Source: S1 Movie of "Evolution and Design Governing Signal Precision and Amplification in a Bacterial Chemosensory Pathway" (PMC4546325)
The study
Myxococcus xanthus is a rod-shaped bacterium with two surface motility systems: S-motility, driven by type-IV pili, and A-motility, driven by the Agl-Glt machinery. The authors study how the Frz chemosensory pathway controls reversals of direction in these systems, using genetics, phylogeny and single-cell tracking.

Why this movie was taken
It is a control for the single-cell assay. The cells are an aglQ mutant, which lacks A-motility. They were injected into a glass microfluidic chamber coated with carboxymethylcellulose, left to settle, then washed with buffer. The medium contains 0.15% isoamyl alcohol, a chemical used to stimulate Frz signalling. Single panel, 40X objective, apparently phase contrast (the method used for cell tracking), with cells dark on a pale background; no fluorescent marker is shown. One frame every 15 s for 30 min in total (about 120 frames), played at 15 frames per second. No clock or scale bar is visible in the frames supplied.

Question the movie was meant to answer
How do individual cells without the A-motility system behave on this surface, in terms of any movement, its speed and its direction over time?

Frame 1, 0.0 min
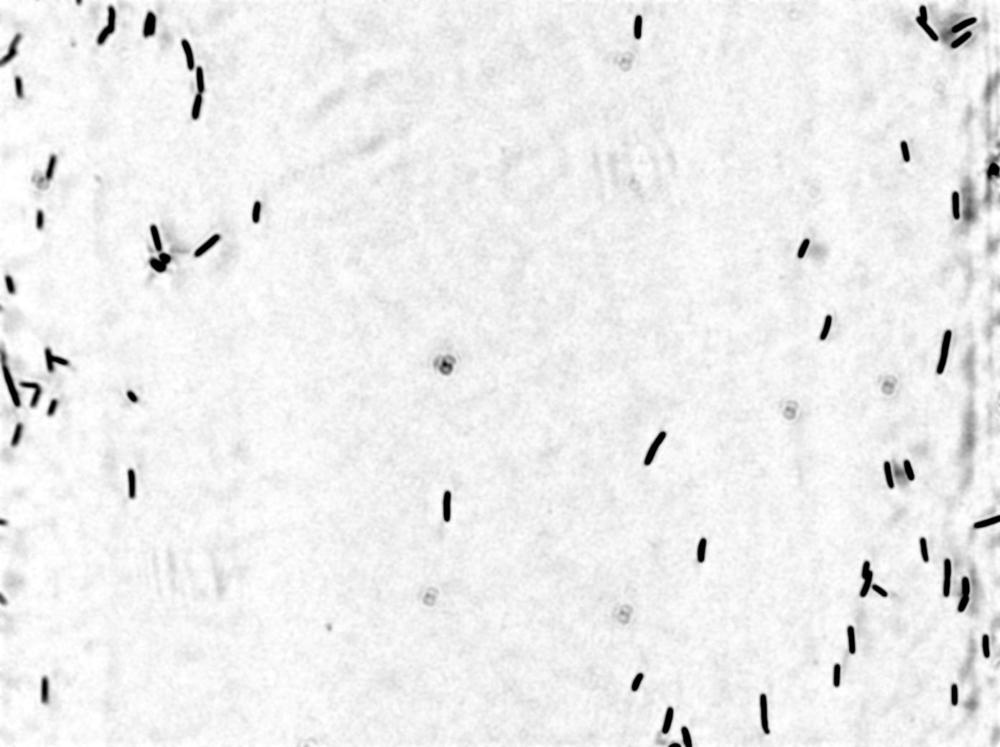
These Myxococcus xanthus rods lack AglQ, part of the proton-driven motor that powers the Agl-Glt machinery, so active movement across the surface would have to come from type-IV pili. From other work, pili extend from the leading pole, attach to a surface or a neighbour, and retract through the PilT ATPase, hauling the cell forward along its long axis. MglA marks the leading pole. Frz signalling prompts MglA and its partner MglB to swap poles, so pili work from the opposite end and the cell reverses without turning round. Isoamyl alcohol stimulates Frz, usually raising reversal frequency. The test is whether pili alone can move isolated cells on carboxymethylcellulose, at what speed, and how often they reverse.

At the start, the cells have settled sparsely: most lie singly, with a few touching groups, including a three-cell chain and small clusters. Many sharp, dark rods lie flat in the focal plane, as expected for cells held at the surface. Many share roughly one long-axis orientation, probably imposed by flow during injection or washing. Their lengths differ about twofold, consistent with different division-cycle stages. A single frame cannot show which cells are motile or which pole leads.

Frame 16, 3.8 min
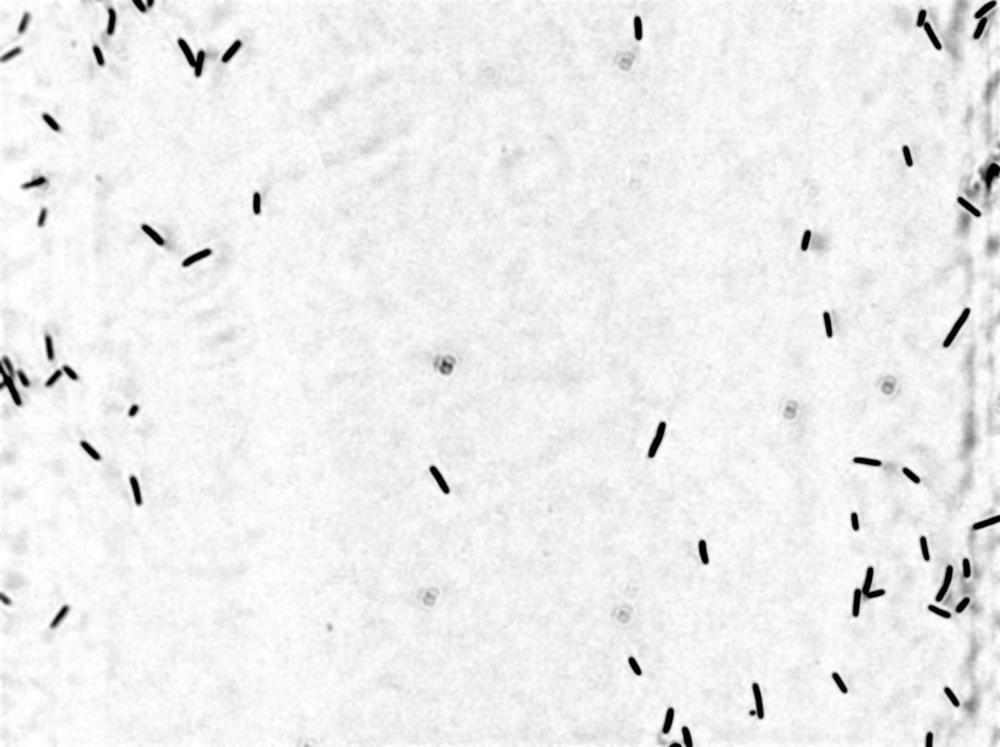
Cells are moving without AglQ, probably by pilus retraction, and several have already reversed. The isolated cell near the chamber centre travels almost two cell lengths in the first 2 min, then backs up by about one without turning round. This fits pili pulling first from one pole and then from the other; Frz-driven exchange of MglA and MglB is the likely switch, though the frames do not show polarity. A cell at lower left makes the clearest shuttle: it advances nearly three lengths by 1.3 min, backs up about 1.5 by 2.5 min, then sets off again, covering about two more by 3.8 min.

Progress is uneven: other cells barely shift or mainly swing about one end, as if pili pull obliquely while part of the body stays held. Neighbours move in different directions and the shared alignment loosens, which argues against steady flow. The three-cell chain breaks up, while two tilted cells in the upper-left group vanish within 15 s, probably by detaching. Isoamyl alcohol may promote the reversals, but that needs an untreated comparison.

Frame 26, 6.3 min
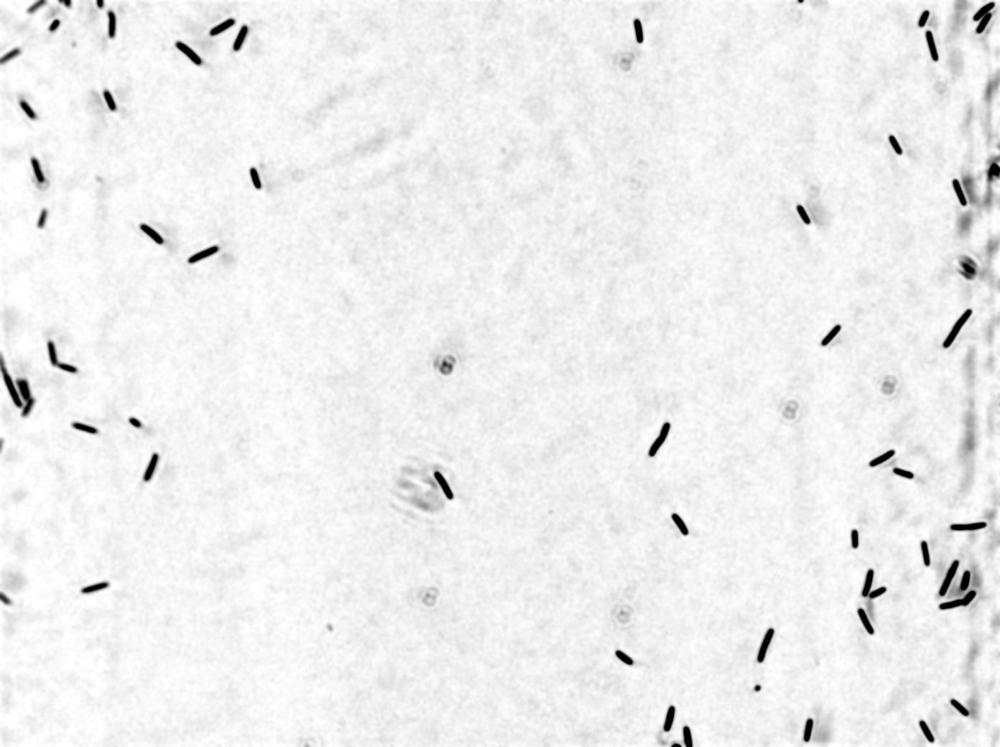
Pili still appear to move single cells in bursts, and reversals continue. The clearest case is one short cell that advances about two lengths by 5.0 min, backs away without turning round, then curves onto a new path, covering more than three lengths by 6.3 min. The chamber-centre cell turns back again: it slides about half a length in its original direction by 4.5 min, waits more than a minute, then retreats over half a length by 6.3 min. This pause before a reversal suggests that a pole switch need not bring immediate traction; pili may need time to regrow and catch the surface.

Motion remains stop-and-go. One long cell near the lower right travels about 1.5 lengths, apparently dragging a particle before leaving it behind. A very short profile swings around in place. It could be a tilted cell held by one pole, as piliated cells are known to tether (PMC4731782), but its apparent length hardly changes, so it may be a genuinely small cell. Several longer cells barely move, so attachment alone does not ensure progress.

The fluid above them is not still: an out-of-focus body sweeps many cell lengths toward the bottom between 4.5 and 5.5 min and has started back by 6.3. Single cells keep going their own ways meanwhile.

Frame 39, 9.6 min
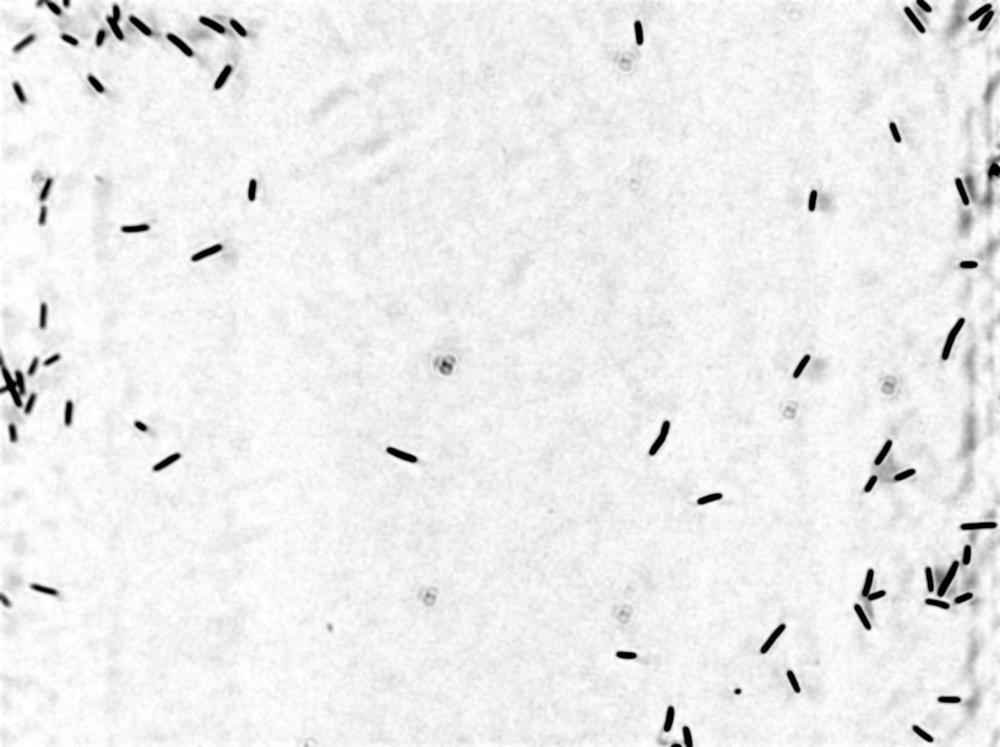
The single-cell reversals continue without AglQ, and some now follow each other quickly. One short cell near the bottom, right of centre, advances by 7.3 min, backs up about a length by 8.6 min, then advances again by 9.6 min, all without turning round. That is two reversals in roughly two minutes, as expected if the piliated pole switches repeatedly. Brief pilus activity at both poles could look similar. On the lower left, a cell runs about two lengths in 45 s, then retreats most of one. Neighbours meanwhile move in other directions, so flow is an unlikely cause.

Traction still comes in bursts. One cell pivots for about a minute, jumps more than a length by 8.1 min, then stops, perhaps because its pili lose grip or stop retracting. Near the right wall, a cell that looked nearly end-on lies flat by 8.1 min, which supports tethering by one pole. Contacts remain temporary: members of the left-hand cluster rearrange and separate, while several long cells stay almost still.

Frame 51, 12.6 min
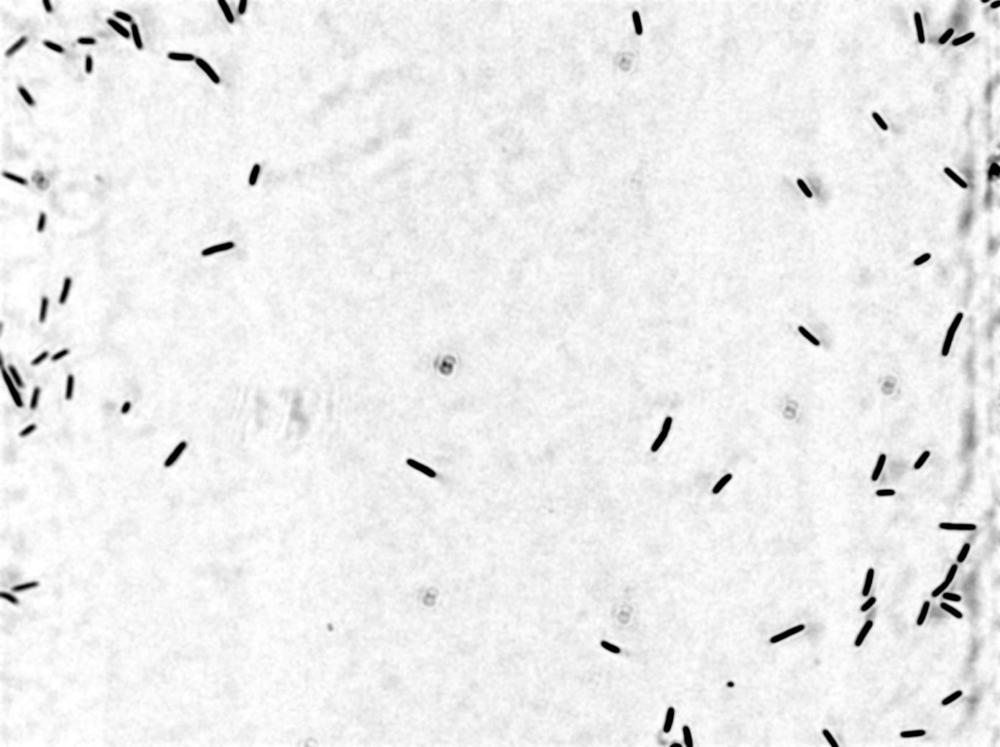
Runs, halts and reversals continue. Probably pilus retraction carries one cell near the left-hand cluster about 3.5 lengths along a curved path; it keeps up well over half a length per 15 s from 10.1 to 11.1 min, then stops dead at 11.3 min beside a neighbour and stays there. Its pili may have lost grip or bound that neighbour, though the contacts are unseen. Near the right wall, a cell that had only crept until 12.1 min jumps over two lengths in 30 s.

A short isolated cell above the nearly still long one advances about a length by 10.6 min, pauses, retreats slightly further by 12.1 min, then advances again: two reversals without turning, consistent with repeated pole switching.

Out-of-focus bodies cross toward the top during this interval, whereas one moved toward the bottom around 5 min, so the fluid shifts back and forth. Flow may swing or assist loosely held cells, but the long curved run and a cell retreating about three lengths toward the bottom go against it, supporting active traction.

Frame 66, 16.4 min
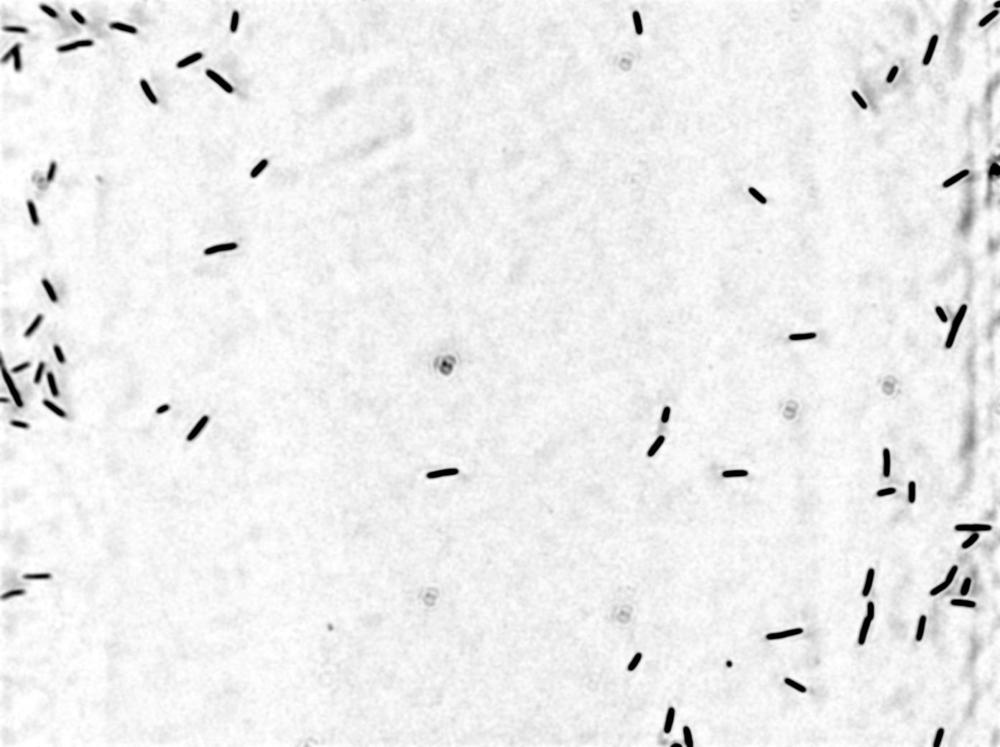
Active reversals continue, and a long cell right of the chamber centre separates into two. It has bent at a hinge nearer its top end, comes apart at about 15.9 min, and is two rods lying apart by 16.4 min. Their lengths add up to that of the parent, as expected if a septum had just closed, and pilus pulling may have helped part them. But the pieces are unequal, about 40 and 60% of the whole, whereas this species normally places its division ring at midcell (PMC7993993). Two cells stuck end to end and letting go therefore remains a real alternative.

The best evidence for traction comes from a short cell toward the right wall. It travels over two lengths toward the bottom by 15.1 min, while out-of-focus bodies cross toward the top, then backs away without turning round and covers nearly three lengths, mainly crosswise, by 16.4 min. Flow cannot explain the outward run. The chamber-centre cell advances nearly a length by 13.9 min, retreats almost as far by 14.6, then advances again by 15.6 and halts, fitting repeated pole switching or alternating pilus activity at both poles. The long cell on the left scarcely moves.

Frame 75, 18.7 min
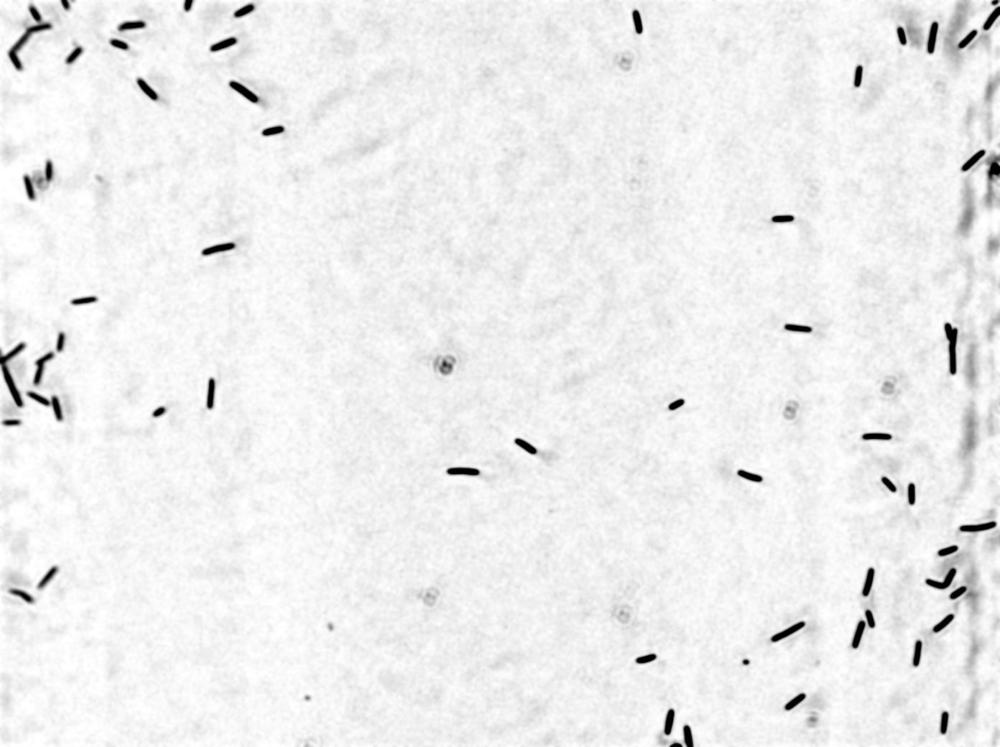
The two cells that parted right of the chamber centre now behave very differently. The longer one travels roughly six of its own lengths by 18.7 min, first crosswise and slightly toward the bottom, then curving back toward the top, while the shorter one mostly swings and creeps. Pili are probably gripping and retracting well on one and holding the other by an end. They separate completely, but this still cannot prove they came from one division.

Other single cells reverse without turning round. One toward the right wall covers over two lengths, mainly crosswise, by 17.9 min, then backs up about one. One at upper left runs about three lengths by 17.6 min, then retreats more than one. The chamber-centre cell retreats about half a length, then slowly advances over a length. Repeated pole switching remains likely, though polarity is unseen. The long left-hand cell stays nearly still, so the shared medium does not make every cell move.

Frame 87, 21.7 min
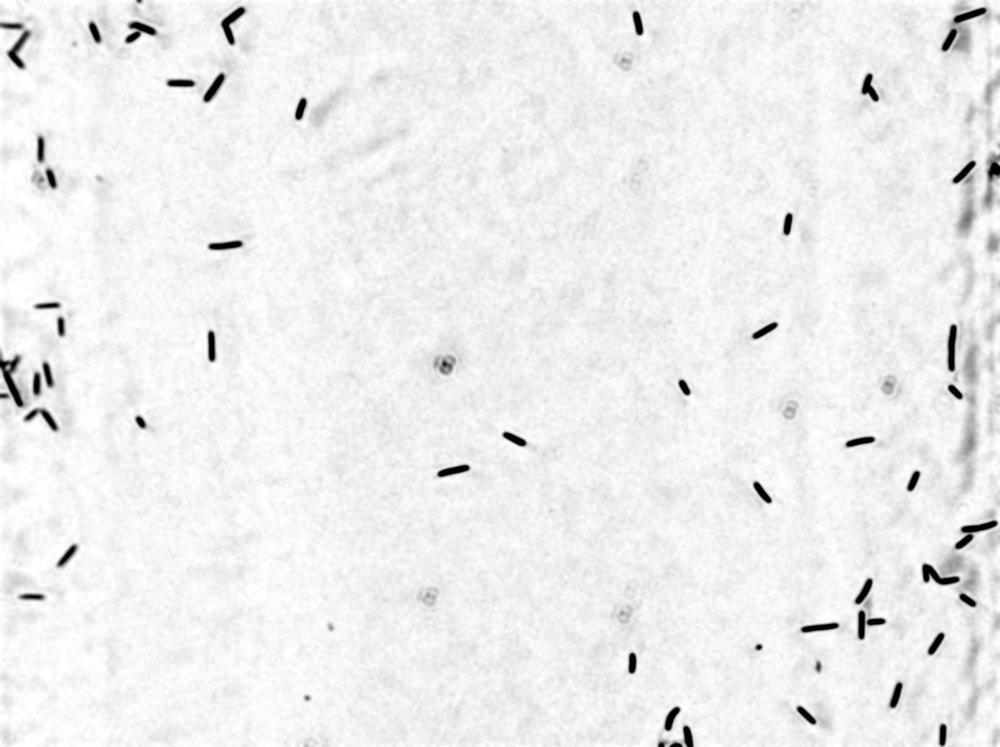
Cells now shuttle back and forth over the same short tracks, which shows how frequent reversal can keep net travel small even when traction is good. The best case is a cell toward the right. It slides about two lengths crosswise by 19.7 min, backs up most of that way along the same line by about 21 min, then sets off again. Assuming a typical body length of 5–7 µm, its first run is roughly 10–15 µm/min.

The long-running cell of the parted pair has reached the original chamber-centre cell. These two neighbours also shuttle by up to about a length, and around 21 min they slide in opposite directions, so shared flow cannot be driving both. The cell above the first one advances toward the top, then retreats about two lengths toward the bottom by 21.7 min. Repeated pole switching remains likely, although alternating pilus activity at both poles is still possible.

A rod on the left, slow in the early minutes, slips half a length toward the bottom, pauses, then backs up about two lengths smoothly. The long cell above it still only swings slightly.

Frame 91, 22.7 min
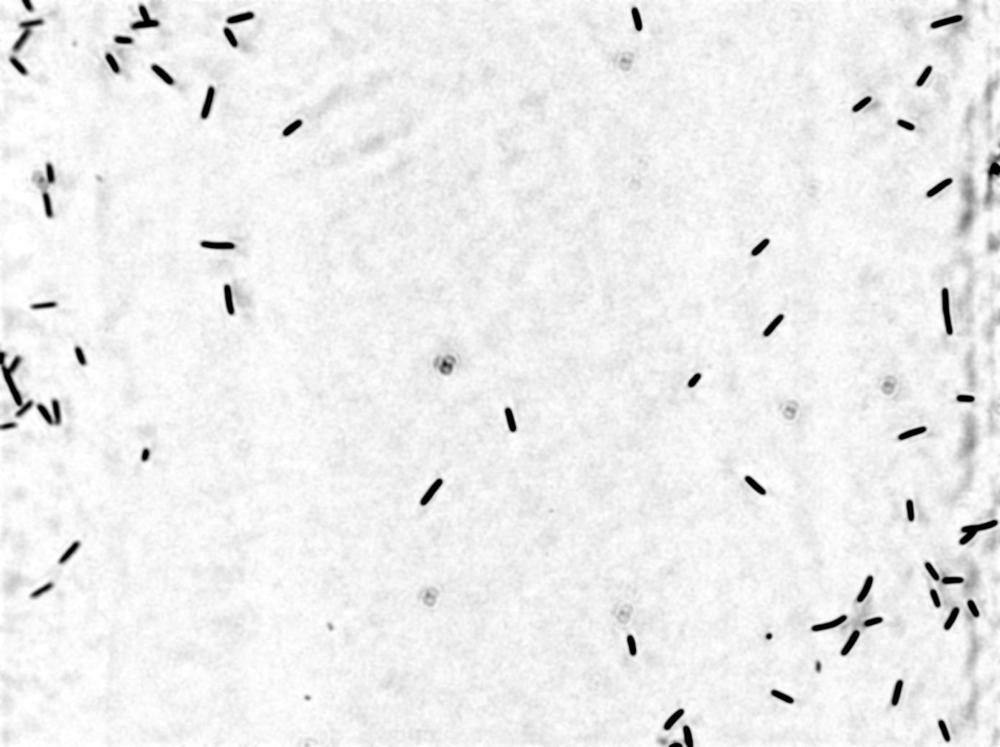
Pilus-type motility now plays out between close neighbours. Near the upper-left edge, a cell slides half a length into a neighbour, touches it for about 15 s, then backs away more than a length without turning round. Contact may have cost it traction before the other pole took over, but coincidence with a Frz-driven switch is equally possible. Lower down, a longer cell slides about two lengths toward the bottom, lying flank to flank with a shorter cell on its way past. Its pili may have gripped that neighbour, although it does not stop there.

Isolated cells still run too. One toward the right wall glides over 1.5 lengths crosswise at an even pace, while a shorter one reverses and covers two lengths toward the bottom. The very long, undivided cell near the right wall, almost still in the opening minutes, slides most of a length toward the top, so great length does not rule out traction. The left-hand rod continues toward the top for about two lengths, then retreats slightly by 22.7 min, perhaps a new reversal. The long cell above it barely moves.

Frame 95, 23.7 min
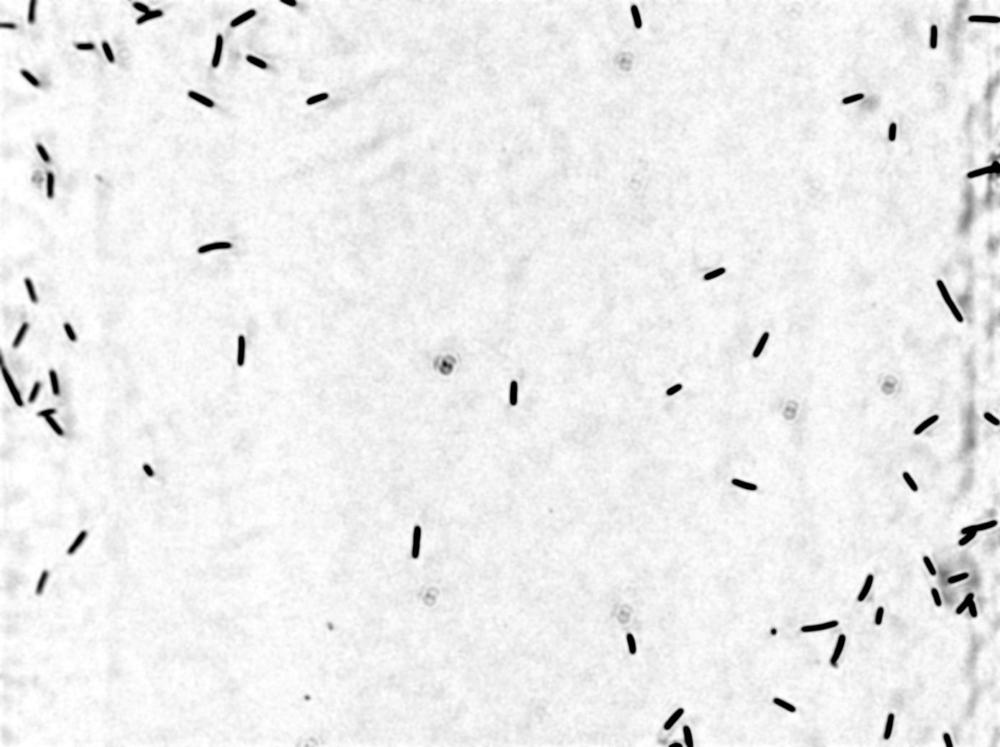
The left-hand rod has truly reversed, which settles the doubt left at 22.7 min. Without turning round, it keeps sliding almost two lengths toward the bottom, at a fairly even pace that slackens by 23.7 min. Sustained backing fits pili pulling from the opposite pole, rather than a cell slipping after losing its grip. The long cell above it only swings, so something else, perhaps strong adhesion or inactive pili, holds it.

Near the chamber centre, the longer cell of the parted pair slides about 1.5 lengths toward the top by 23.2 min, halts for about 15 s, then retreats roughly half a length. Beside it, the original chamber-centre cell covers about 1.5 lengths toward the bottom. At upper left, two neighbours likewise pass each other in opposing directions. Such independence points to traction generated by each cell.

In the left-hand cluster, a touching pair separates as one member withdraws over a length, so these contacts remain reversible.

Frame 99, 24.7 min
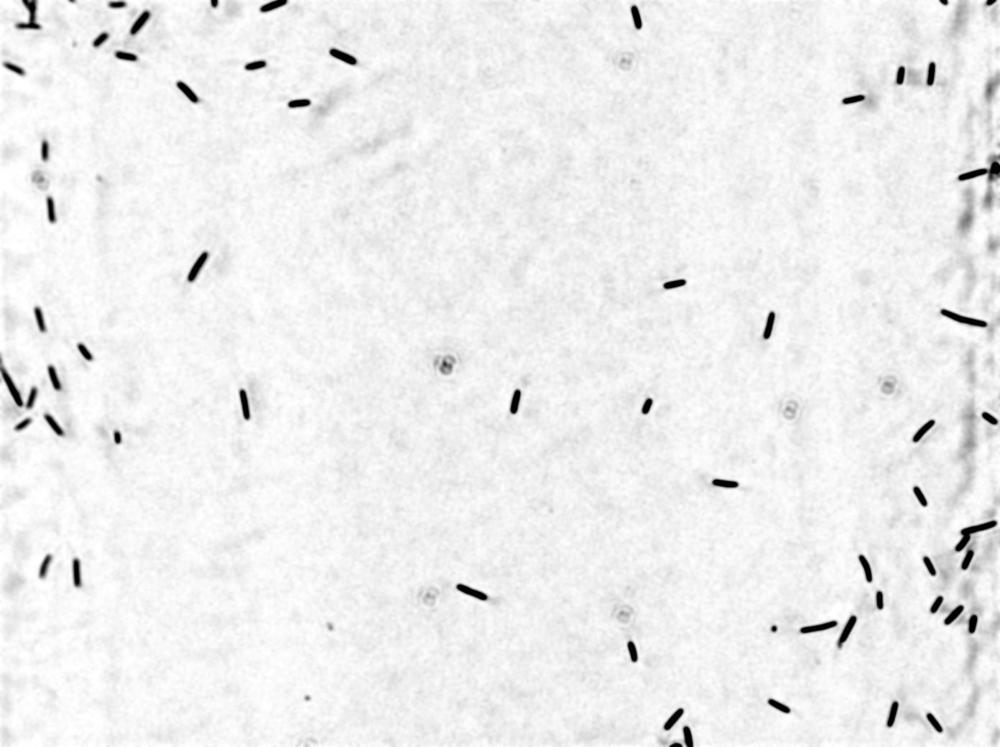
Traction now reaches one of the cells that had seemed stuck: the long cell above the left-hand rod. Its leading pole turns toward the bottom, its body bends and follows, and it advances most of a length by 24.5 min before halting. The bend suggests oblique pulling at one pole while the rest still adheres. This makes lasting loss of pilus activity an unlikely reason for its earlier stillness; weak pulling or strong adhesion fits better.

The rod below it continues nearly two lengths toward the bottom without reversing, so its present run has lasted over two minutes. The original chamber-centre cell, now at lower centre, curves through about two lengths, then slows sharply, as if losing grip.

At upper right, a very short cell barely moves until 24.2 min, then shoots over three lengths toward the top in 30 s, while its neighbour slides toward the bottom. A shared current cannot move both, so each probably generates its own pull.

